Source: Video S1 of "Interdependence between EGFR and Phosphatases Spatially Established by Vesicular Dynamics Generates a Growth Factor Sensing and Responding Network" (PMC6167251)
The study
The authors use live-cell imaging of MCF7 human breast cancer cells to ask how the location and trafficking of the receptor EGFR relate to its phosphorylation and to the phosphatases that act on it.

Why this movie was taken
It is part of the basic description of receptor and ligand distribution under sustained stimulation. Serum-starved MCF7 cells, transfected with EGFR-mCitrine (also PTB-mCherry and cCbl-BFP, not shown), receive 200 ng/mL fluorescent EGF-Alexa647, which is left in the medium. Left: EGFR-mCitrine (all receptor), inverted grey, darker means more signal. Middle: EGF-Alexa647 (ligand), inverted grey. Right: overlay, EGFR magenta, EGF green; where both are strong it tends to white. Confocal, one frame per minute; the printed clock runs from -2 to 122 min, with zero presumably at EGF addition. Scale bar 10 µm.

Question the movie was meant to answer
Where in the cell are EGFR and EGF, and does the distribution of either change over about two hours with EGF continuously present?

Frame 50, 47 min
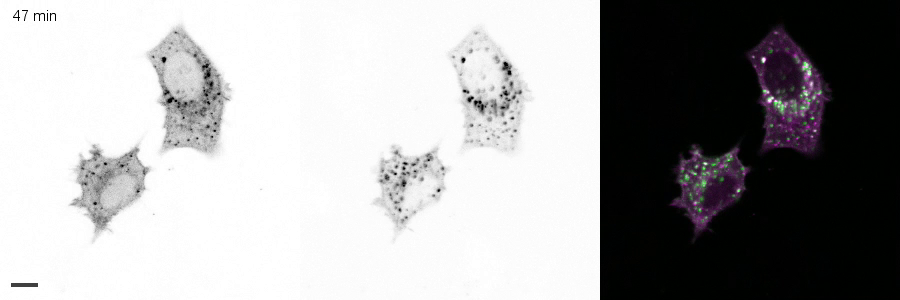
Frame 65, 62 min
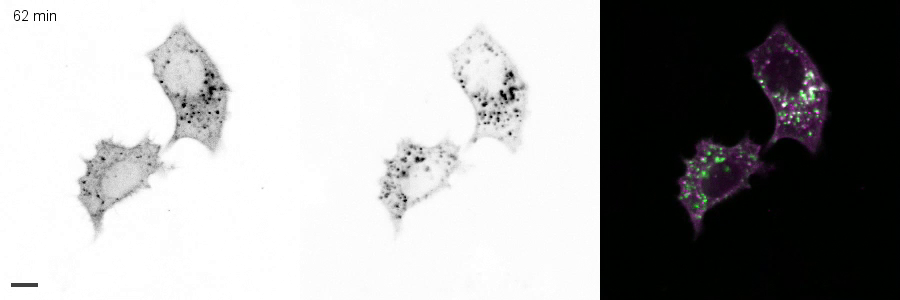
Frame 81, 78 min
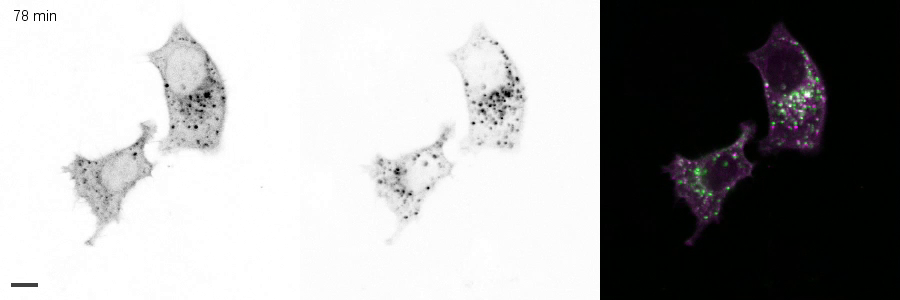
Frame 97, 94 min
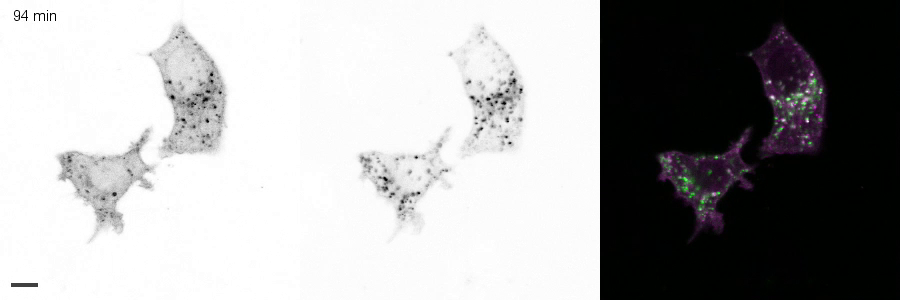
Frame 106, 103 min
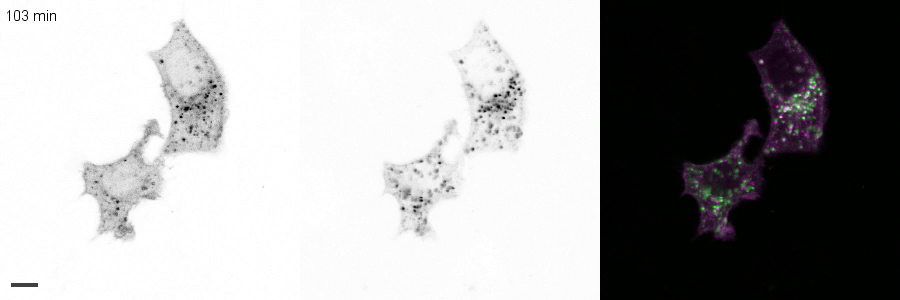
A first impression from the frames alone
Late protrusions carry receptor but little ligand although EGF is still in the medium. Seen: at 1 min EGF outlines every edge. After uptake the ligand outline never returns, yet new ruffles and fronts at 72-122 min show clear EGFR and only faint EGF. The notes put EGF per EGFR at thin edges at about half its 6-9 min value, with no visible fall in medium signal. Established: near-saturating EGF should occupy exposed receptor. Inference: arriving receptor is poorly occupied because it has just been recycled or synthesised, or the edge receptor is not exposed to EGF (sub-membrane vesicles), or its binding affinity has dropped. This bears directly on whether sustained EGF exhausts or only renews the surface pool.

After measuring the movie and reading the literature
Late cell edges show receptor but less ligand
In both of the two cells filmed with the growth factor EGF left in the medium, the thin edges end up after two hours with about half as much EGF per EGF receptor as at 4-9 minutes, a deeper version of a decline the paper already plots, and the movie cannot tell whether the ligand-poor receptor is on the surface or just beneath it.

Two tests come first. The decisive one, labelling only surface receptor or adding EGF of a second colour, cannot be run on these files. The available one, comparison with the washout movie, came out against the measure: edge EGF per EGFR falls to 45-57% with EGF present and to 43-50% after EGF is removed. That movie is a poor control (other gain, untransfected neighbours), but the ratio cannot be read as percent occupancy.

What is seen is solid for this movie. In 2 of 2 cells, across 9 of 9 combinations of mask and vesicle cut-off, EGF per EGFR in the outer 4 pixels at 110-122 minutes is about half its 4-9 minute value; all 13 late frames lie below every 4-9 minute frame and below the 1-minute frame. All 8 late protrusion regions read 0.28-0.41 against 0.55-0.65 in 4 early regions at 2-5 minutes, though only 0.34-0.44 at 1 minute, when binding was incomplete. Scaling is fixed, medium EGF does not fall, and interior EGF per EGFR rises, so general fading or depletion is unlikely.

The cause is untested. The receptor outline disappears with the ligand outline: EGFR just inside the rim falls from about 108 to 56 grey levels, and the late ratio is nearly flat from rim to interior. The rim is no longer obviously dominated by surface receptor. I favour dilution by receptor EGF cannot reach, at about 50%. Against this, thin ruffles are ligand-poor too, 3 of 8 late regions have low ligand-to-receptor slopes, and the slope over thin regions nearly halves. Recycled, briefly empty surface receptor is the main rival; from Figures S1E and S1K I would expect 15-20% empty, not half, which is an inference.

The paper already plots the quantity. Figure 1I (16 cells) shows membrane EGF/EGFR falling to about 0.8 with stable extracellular EGF, and Figure 1G with the text describes ligandless receptor returning. A wider band with vesicles gives 0.78 here, so these cells look ordinary. Figure 1J, where the membrane ratio of a related construct rises slightly and dimers persist, speaks against falling occupancy.

Nearest opened paper: the source itself; Baumdick 2015 (PMC4716840) gives the recycling background. What is left is narrow: in these two cells the vesicle-free rim falls further than the published membrane average. The observation is confirmed, its meaning cannot be told, and interest is low.

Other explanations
1. Unliganded receptor truly on the surface, renewed by recycling, about 27% as main cause. For: the source paper infers retrograde ligandless traffic under sustained EGF (Fig 1G and text); edge/inner EGFR recovers while EGF does not; thin ruffles are affected. Against: binding plateaus within 1-2 min (Fig S1E) and internalisation is near 0.3 per min (Fig S1K), which predicts about 15-20% unoccupied rather than half (my estimate from values read off plots); absolute edge EGFR does not rise.
2. Optical or baseline effects (endocytic vesicles too small to exclude inflating 4-9 min; compressed 8-bit video; halo), about 18%. For: the washout movie falls equally; the fall is smaller against 1 min. Against: 9 of 9 mask and vesicle settings agree in both cells, and the ratio is already 0.58-0.66 at 2-3 min, before most vesicles form.
3. Lower affinity of late receptor, about 4%. Untested; 200 ng/mL is near saturation (Fig S1B).
4. General dye fading or ligand depletion, about 1%. Against: medium EGF does not fall, interior EGF/EGFR rises in 2 of 2 cells, and fading of mCitrine would raise the ratio.

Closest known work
Nearest, opened: PMC6167251 (source paper). Same: the membrane EGF/EGFR ratio declines under sustained EGF, and ligandless receptor recycles. Left as new: only that in this movie's 2 cells the vesicle-free rim and protrusions fall to about half rather than 0.8.
PMC4716840 (Baumdick 2015, opened in passages): unliganded EGFR recycles through Rab11 endosomes, EGF-bound receptor goes to late endosomes, in COS-7 cells; I saw no passage on late edge occupancy under sustained EGF.
PMC6533059 (opened in passages): an impermeant label separating surface from endosomal EGFR, the kind of tool needed; not this observation.
Seen as search results only: PMC4538861, PMC3692516, PMC9726709. No returned title or opening describes ligand-poor late protrusions; the search covers titles and abstracts of open papers only.

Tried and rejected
Nonlinear or changing display scale: rejected. Panel misregistration: rejected. Medium depletion and general dye fading: not supported. Choice of mask or vesicle cut-off: does not change the result, 9 of 9 settings in each cell. Washout movie as negative control: fails to separate the conditions. Local pixel slopes as a test of surface versus internal receptor: inconclusive, falling with one mask, within the early range in 5 of 8 ROIs. The thin-protrusion mask failed on Video S2 because of a poor cell mask; replaced by edge-distance profiles.

